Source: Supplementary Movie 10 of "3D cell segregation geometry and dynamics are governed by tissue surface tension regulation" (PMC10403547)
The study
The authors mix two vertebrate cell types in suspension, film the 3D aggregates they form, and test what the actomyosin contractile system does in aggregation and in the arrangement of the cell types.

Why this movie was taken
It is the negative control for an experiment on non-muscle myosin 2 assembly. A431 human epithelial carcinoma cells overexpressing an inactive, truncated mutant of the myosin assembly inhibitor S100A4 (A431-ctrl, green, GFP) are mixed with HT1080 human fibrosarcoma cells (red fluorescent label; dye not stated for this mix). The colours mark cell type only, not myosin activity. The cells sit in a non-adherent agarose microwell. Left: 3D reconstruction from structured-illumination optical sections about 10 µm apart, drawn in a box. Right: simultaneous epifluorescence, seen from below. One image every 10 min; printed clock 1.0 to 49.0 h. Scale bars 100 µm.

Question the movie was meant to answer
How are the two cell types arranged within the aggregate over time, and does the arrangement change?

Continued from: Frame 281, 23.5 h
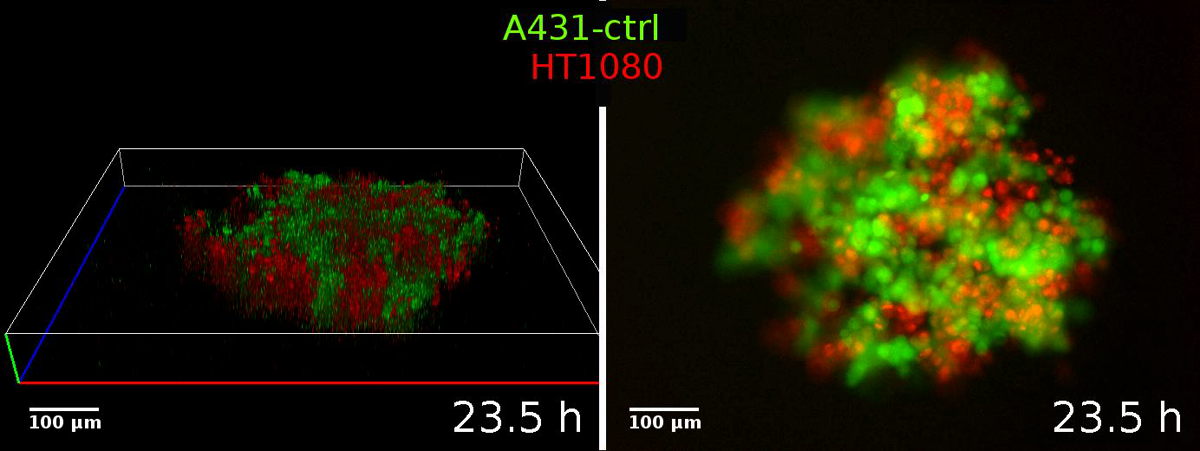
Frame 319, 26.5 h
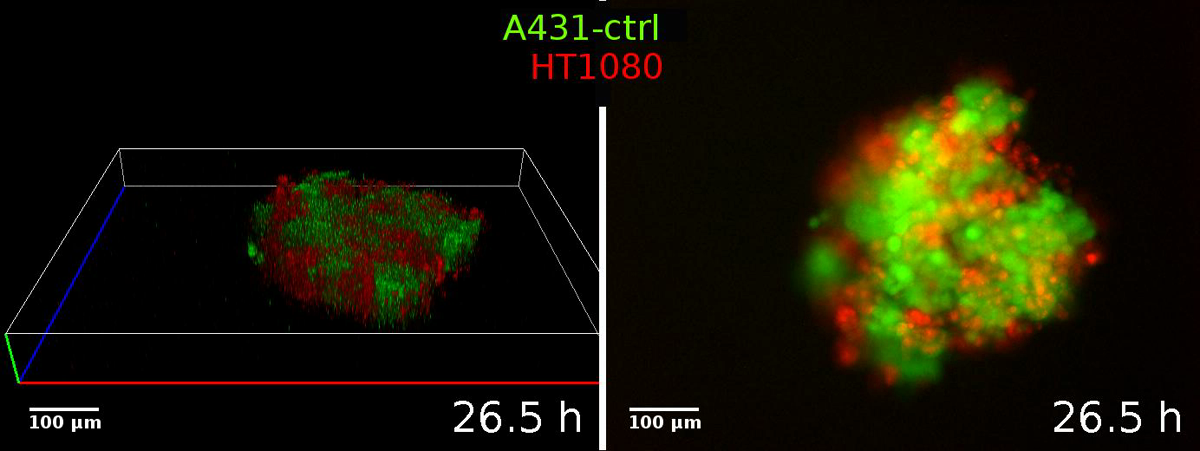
The aggregate has now entered real compaction, its first large shrinkage. The span between the opposite points falls from about 570 to 440 µm, the other axis from about 500 to 460 µm, and the projected area by nearly 30%. The shrinkage continues through several successive images and is mostly complete by about 25 h, which argues against a chance focal shift. It is strongly one-sided: the lagging tip and its neighbouring rim groups are reeled in and that flank rounds up, while the opposite side hardly moves. Actomyosin tension, now probably carried across better-connected cadherin contacts, seems to be pulling weakly attached groups inward and thickening the mass. The blurred rim fits that thickening.

Inside, most dark gaps close, and the separate central A431 clusters become one broad tract with indistinct borders, as expected if E-cadherin contacts widen, though added depth also blurs them. The notch beside the mixed lobe persists but grows shallower, roughly 70 to 55 µm, so links that had yielded are closing.

HT1080 cells border more of the rounded flank, but A431 groups still reach the rim and HT1080 cells remain inside. This is at most a hint of HT1080 enveloping the A431 cells.

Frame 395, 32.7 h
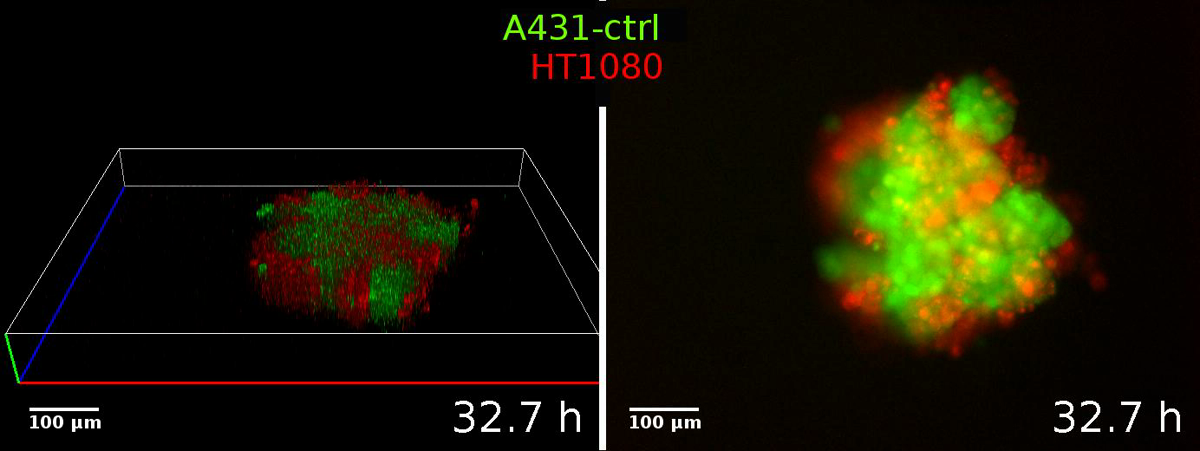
The aggregate is still compacting, but more slowly, and its A431 cells are becoming cohesive, tissue-like domains. Over six hours the main body shrinks from about 440 to 400 µm along its longer axis, mostly as rim groups opposite the notch draw in, and the dark gap near the centre closes by 28.5 h. A431 cells beside the notch, knobbly at first, pack into two lobes with smoother borders. E-cadherin contacts have probably widened while actomyosin tension rounds each lobe's free surface; defocus alone would not be expected to smooth in-focus edges this way.

HT1080 cells are increasingly confined to the spaces between A431 domains: a clump fills the notch, another persists inside, and more line the lower and blurred rims. The 3D view shows the same broad alternating patches. A few HT1080 cells still trail outside, weakly attached.

Both A431 lobes remain exposed at the surface, so the hint of HT1080 envelopment has not become a shell. Domains are coarsening; full sorting is not evident.

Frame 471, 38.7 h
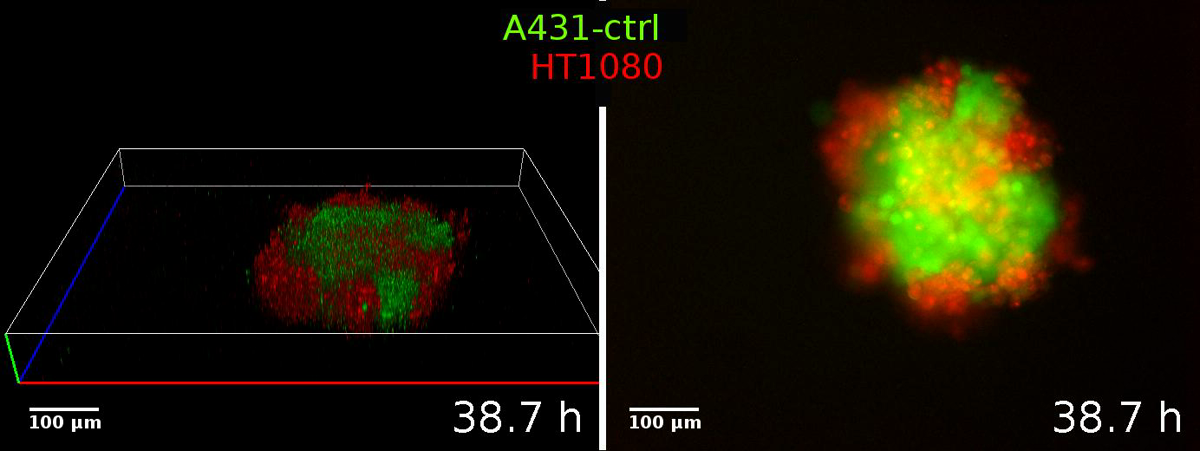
The two cell types are now sorting more than the aggregate is compacting: A431 domains join into one central mass and HT1080 cells accumulate around it. The main body shortens only slightly, from about 410 to 395 µm. The A431 lobe beside the notch flattens into a smoother flank, and a small A431 projection on the opposite side is no longer distinct from 36.7 h, probably drawn in. Widening E-cadherin contacts and cortical tension would together minimise the A431 domain's free surface, though added depth also blurs its borders.

Along the lower rim, a mixed region gives way to a nearly continuous run of HT1080 cells at about 36.7 h, but within an hour it parts into two neighbouring groups with A431 cells showing in a shallow cleft between them. The 3D view agrees that HT1080 cells gain ground there, replacing an A431 strip on the near side. HT1080 cells probably spread over the A431 surface, or are displaced there as A431 cells cohere.

This strengthens the envelopment hint, but the shell is incomplete: A431 cells remain exposed in the cleft, on one flank and in the 3D view, and an HT1080-rich patch still overlaps the centre. A few rounded A431 cells on the flank look poorly integrated.

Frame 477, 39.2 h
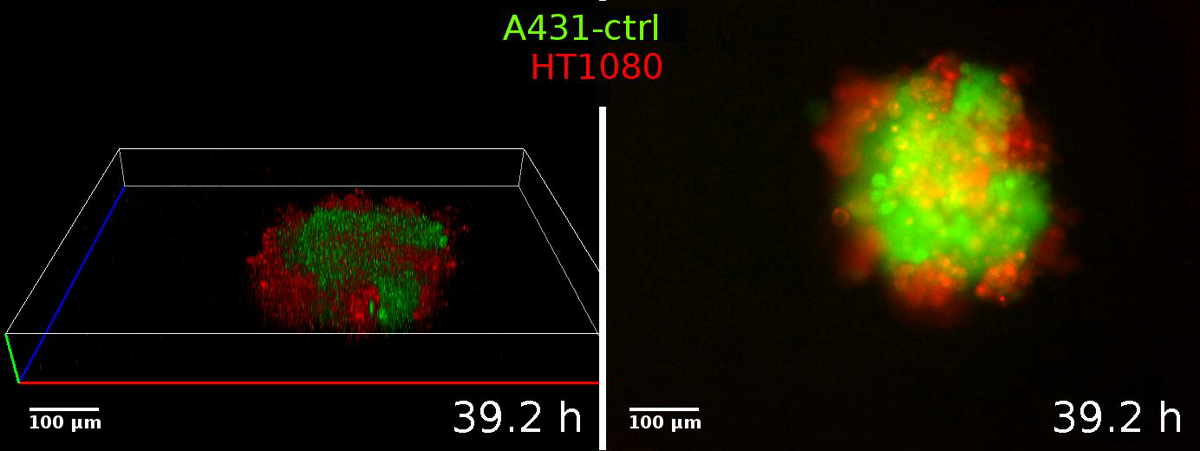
The HT1080 cover remains a set of separate clumps around the A431 core, and this interval brings local rearrangement without clear compaction. Along the lower rim, the shallow cleft between two HT1080 groups widens, leaving one group compact and sharp-edged and the other blurred. HT1080 cells are thus gathering within each group and not yet bridging the A431 surface between them, although a focal shift could accentuate the split.

The central A431 mass stays coherent, as expected if its E-cadherin contacts persist. On one flank, however, three rounded A431 cells now stand out where two were clear before; they may be poorly integrated, dividing or dying, or simply better focused. A rounded HT1080 cell also sits loosely outside that flank, while a trailing HT1080 group opposite lies slightly closer to the mass.

All this appears in one update after 39.0 h, so no speed can be read.

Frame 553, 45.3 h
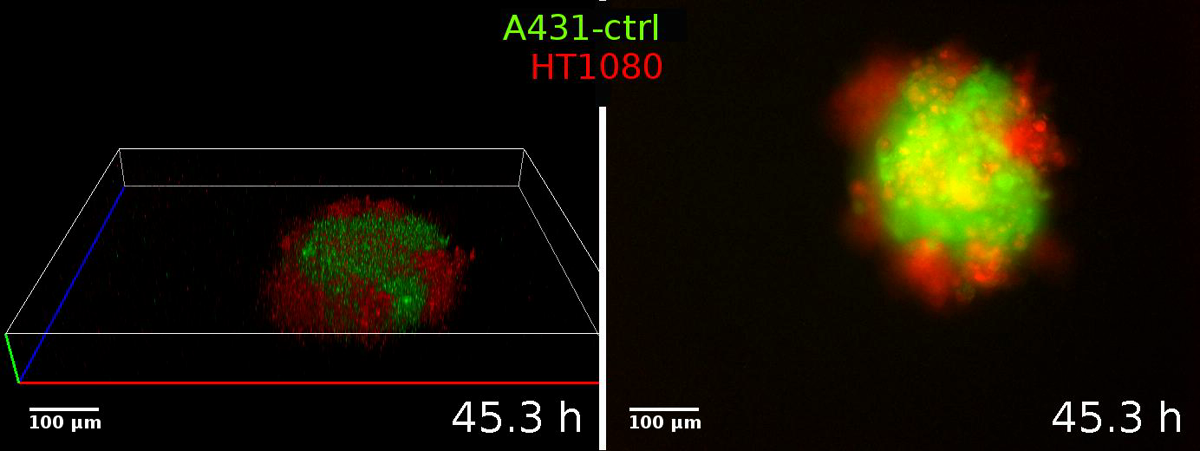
The A431 cells are rounding into a smoother core while the HT1080 cells consolidate as discrete caps, so sorting advances without sealing a shell. The A431 domain narrows from about 270 to 240 µm and its flanks smooth steadily. Rounded A431 cells that jutted from one flank mostly become flush with it by 45.3 h, making incorporation likelier than death. Cortical actomyosin and E-cadherin contacts are probably minimising the core's free surface, although blur softens it too.

Opposite that flank, loose HT1080 cells draw into a brighter clump that roughly doubles in area and persists. The HT1080-rich patch over the centre shrinks gradually, perhaps as cells leave for the periphery; a focal change could contribute. The two lower HT1080 groups draw close again, narrowing the cleft between them without closing it.

A431 cells remain exposed on a flank and in the 3D view, curving around an HT1080 region. This is partial envelopment. Cells that end up outside usually have the lower tissue surface tension [PMC5450835], and in the study's unmodified A431 mix HT1080 cells form a nearly complete ring by about 21 h, so the pair can enclose more fully. Here spreading may be unfinished, HT1080 cells too few, or their grip on this A431 surface too weak.

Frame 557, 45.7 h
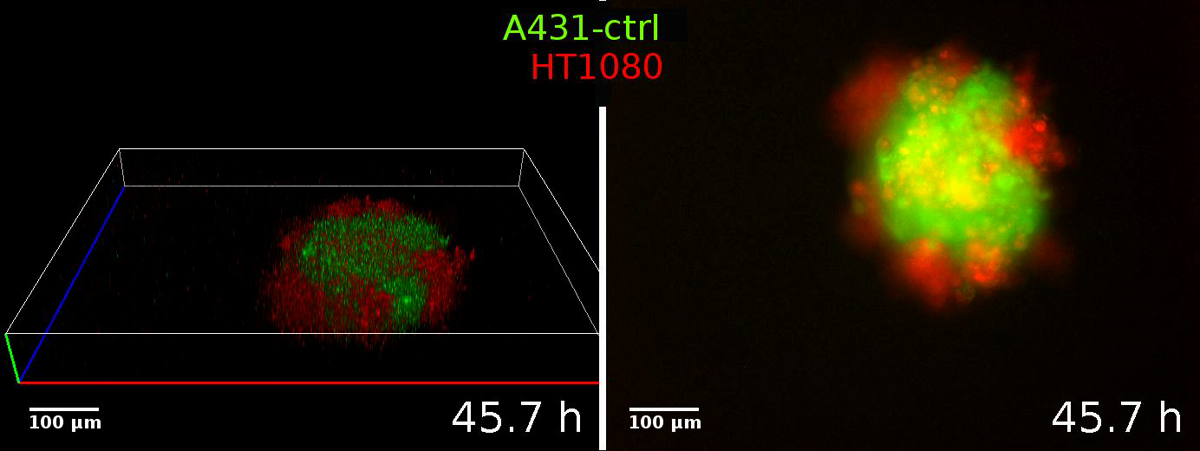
The A431 core and its HT1080 caps show no measurable change between 45.3 and 45.7 h. Single rounded cells over the core, the loose HT1080 cells at the edge of the side clump and the speckle in the 3D view all keep the same positions. Live cells would be expected to shift at least slightly in 20 min, so this is most likely one image repeated under the running clock. It therefore cannot show that cortical tension and cadherin adhesion have reached balance, or that sorting has stopped.

The last established arrangement still holds: a coherent A431 domain, partly enclosed by separate HT1080 clumps and still exposed between them, with an HT1080 region indenting it in the 3D view. Whether the HT1080 cells can still spread over the bare A431 surface, or are held back by their own cohesion, has to be judged from later images.

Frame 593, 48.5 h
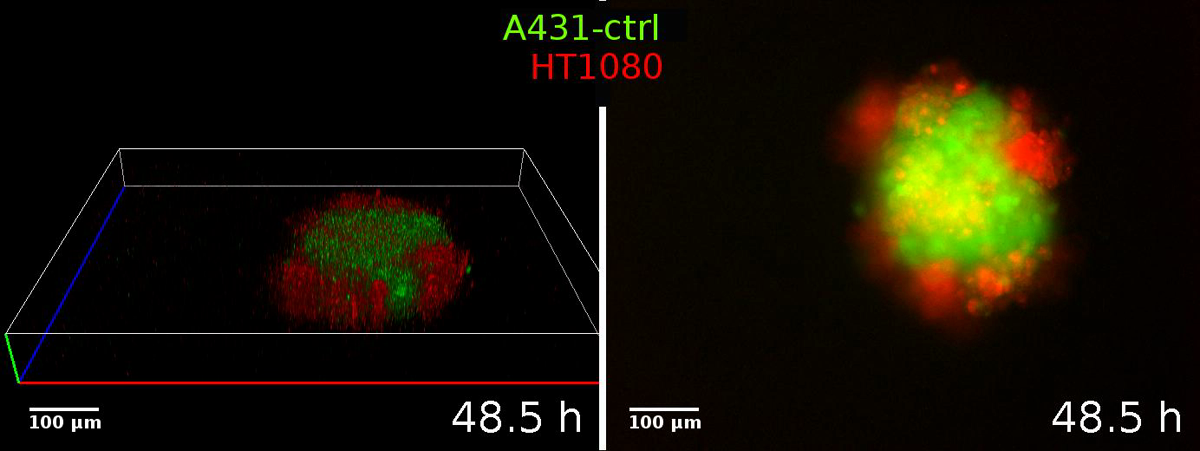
The aggregate remains partly enveloped, with the HT1080 cells still gathering into caps and the A431 core still drawing in slightly. Across successive images the HT1080 clump beside the core gains about a fifth in area and turns from a knobbly group with loose cells into a denser cap, while A431 cells on either side stay exposed. HT1080 cells there seem to pack together, perhaps through N-cadherin contacts tightened by cortical actomyosin, or to be fed by arriving neighbours, more than they spread over the core. Dye brightness and focus may exaggerate the packing.

The A431 domain narrows only slightly, to about 235 µm, and keeps its smooth outline, while the whole mass spans about 390 by 350 µm, so compaction has nearly stalled. In the 3D view, the A431 arm curving toward the near side narrows to a small lobe between HT1080 regions, so HT1080 cells may be covering or displacing it there. HT1080 signal over the core becomes less punctate but persists, and a few rounded cells remain loosely attached at the rim. Sorting is advanced, yet incomplete, and still moving outward for the HT1080 cells.

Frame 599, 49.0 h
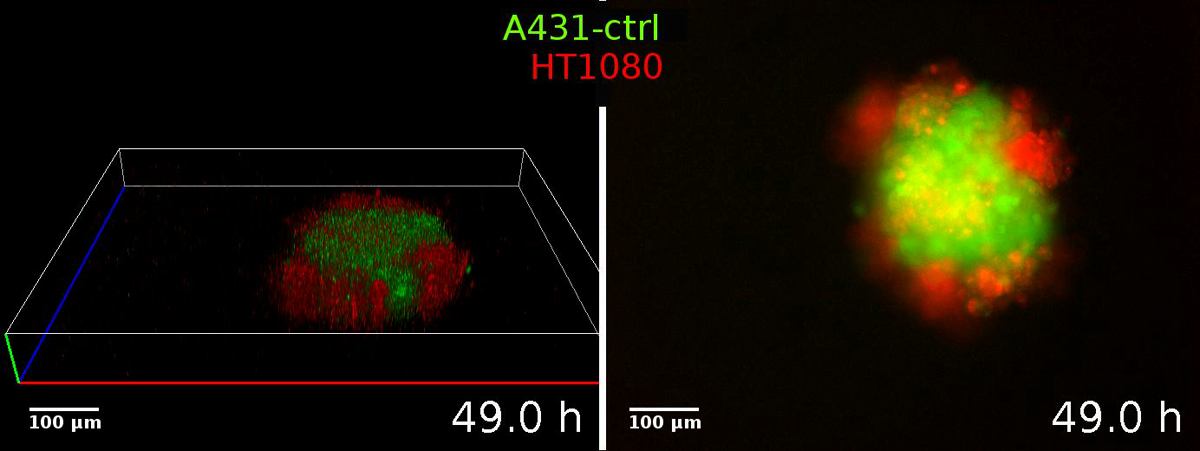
The A431 core and its HT1080 caps show no measurable change between 48.5 and 49.0 h. Even the small rounded cells at the lower rim and the single bright A431 cells in the exposed flank hold exactly the same positions, so this is most likely one image repeated under the running clock. It cannot show that the aggregate has reached mechanical balance.

The movie therefore ends on the last established arrangement: two initially intermixed cell types have coarsened into a coherent A431 domain partly enclosed by separate HT1080 caps, with A431 cells still exposed between them. An A431 core inside HT1080 cells fits higher cohesion or cortical tension in A431 cells than in HT1080 cells, though neither was measured here. The gaps in the cover may mean weak spreading, too few HT1080 cells or unfinished sorting, and the role of myosin 2 can be judged only against aggregates with active S100A4.

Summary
Cadherin adhesion probably holds these cells together while cortical actomyosin pulls the aggregate inward and rounds its surfaces; neither was labelled here. At 1.0 h, A431 and HT1080 cells form a loose, intermixed layer about 565 µm across. It loses about a tenth of its projected area by 5 h, then hardly shrinks until about 20 h; meanwhile neighbours exchange, gaps open and close, and same-type patches coarsen. By 21.0 h, notches divide the rim into mixed lobes, suggesting that cells pull together within groups more strongly than the links between groups can hold.

Compaction starts modestly at 21 to 22.5 h and is strong between 23.5 and 25 h, mainly because one flank is drawn in. By 26.5 h the longest span is about 460 µm and the projected area is nearly 40% below its 20 h value. Compaction then slows. A431 patches join into smoother domains by 32.7 h and one central mass by 38.7 h, while HT1080 cells gather around it. From 39 to 48.5 h, the HT1080 cells consolidate into separate caps and the A431 core narrows and smooths, with the mass finally about 390 by 350 µm. Repeated images cannot show mechanical rest.

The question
Yes, the arrangement changes: from intermixed (1.0 and 11.5 h), through coarse alternating patches within lobes (21.0 h), to a largely continuous A431 core partly enclosed by HT1080 caps (38.7 and 49.0 h). The HT1080 share of the label at the rim rises from 45% to 50% by 21.0 h and 67% by 49.0 h, while its share in the core stays near 40 to 45%. A431 cells stay exposed between the caps, most convincingly in the final 3D view, so no complete HT1080 shell is seen.

The movie answers clearly that the types segregate, but only partly what the final geometry is. The HT1080 signal overlying the core could come from cells beneath or within it, and the 3D view shows one side. Whether sorting has ended is unknown. In the companion aggregate with active S100A4, the HT1080 share hardly shifts toward the rim (43% to 48%, core 48% to 51%), HT1080 patches persist inside and the final projected area is about a third larger. That fits a need for A431 myosin 2 assembly in placing A431 cells inside, but it compares single aggregates.

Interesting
Same-type patches coarsen before strong compaction: their length scale grows from about 16 µm at 1.0 h to 32 µm at 21.0 h, though defocus inflates part of this. Cell mixing may need a loose mass, with compaction waiting for connected contacts. I am fairly sure of the order, but not the cause. Blocking E-cadherin or inhibiting myosin 2 before or after 22 h would test this.

HT1080 cells gather into caps here, yet in the study's unmodified A431 mix they form a nearly complete ring by about 21 h. The pair can therefore enclose more fully; fewer HT1080 cells, slower sorting or altered A431 surfaces could explain the gaps. I am confident of the difference, not the mechanism. Varying the cell ratio, knocking down N-cadherin and measuring tension in single-type aggregates would separate these.

HT1080-labelled spots persist over the A431 core to 49.0 h. They could be trapped cells, surface cells, debris or label taken up by A431 cells. I am unsure which. Confocal sections of cleared aggregates, a nuclear HT1080 reporter and a death marker would distinguish them.

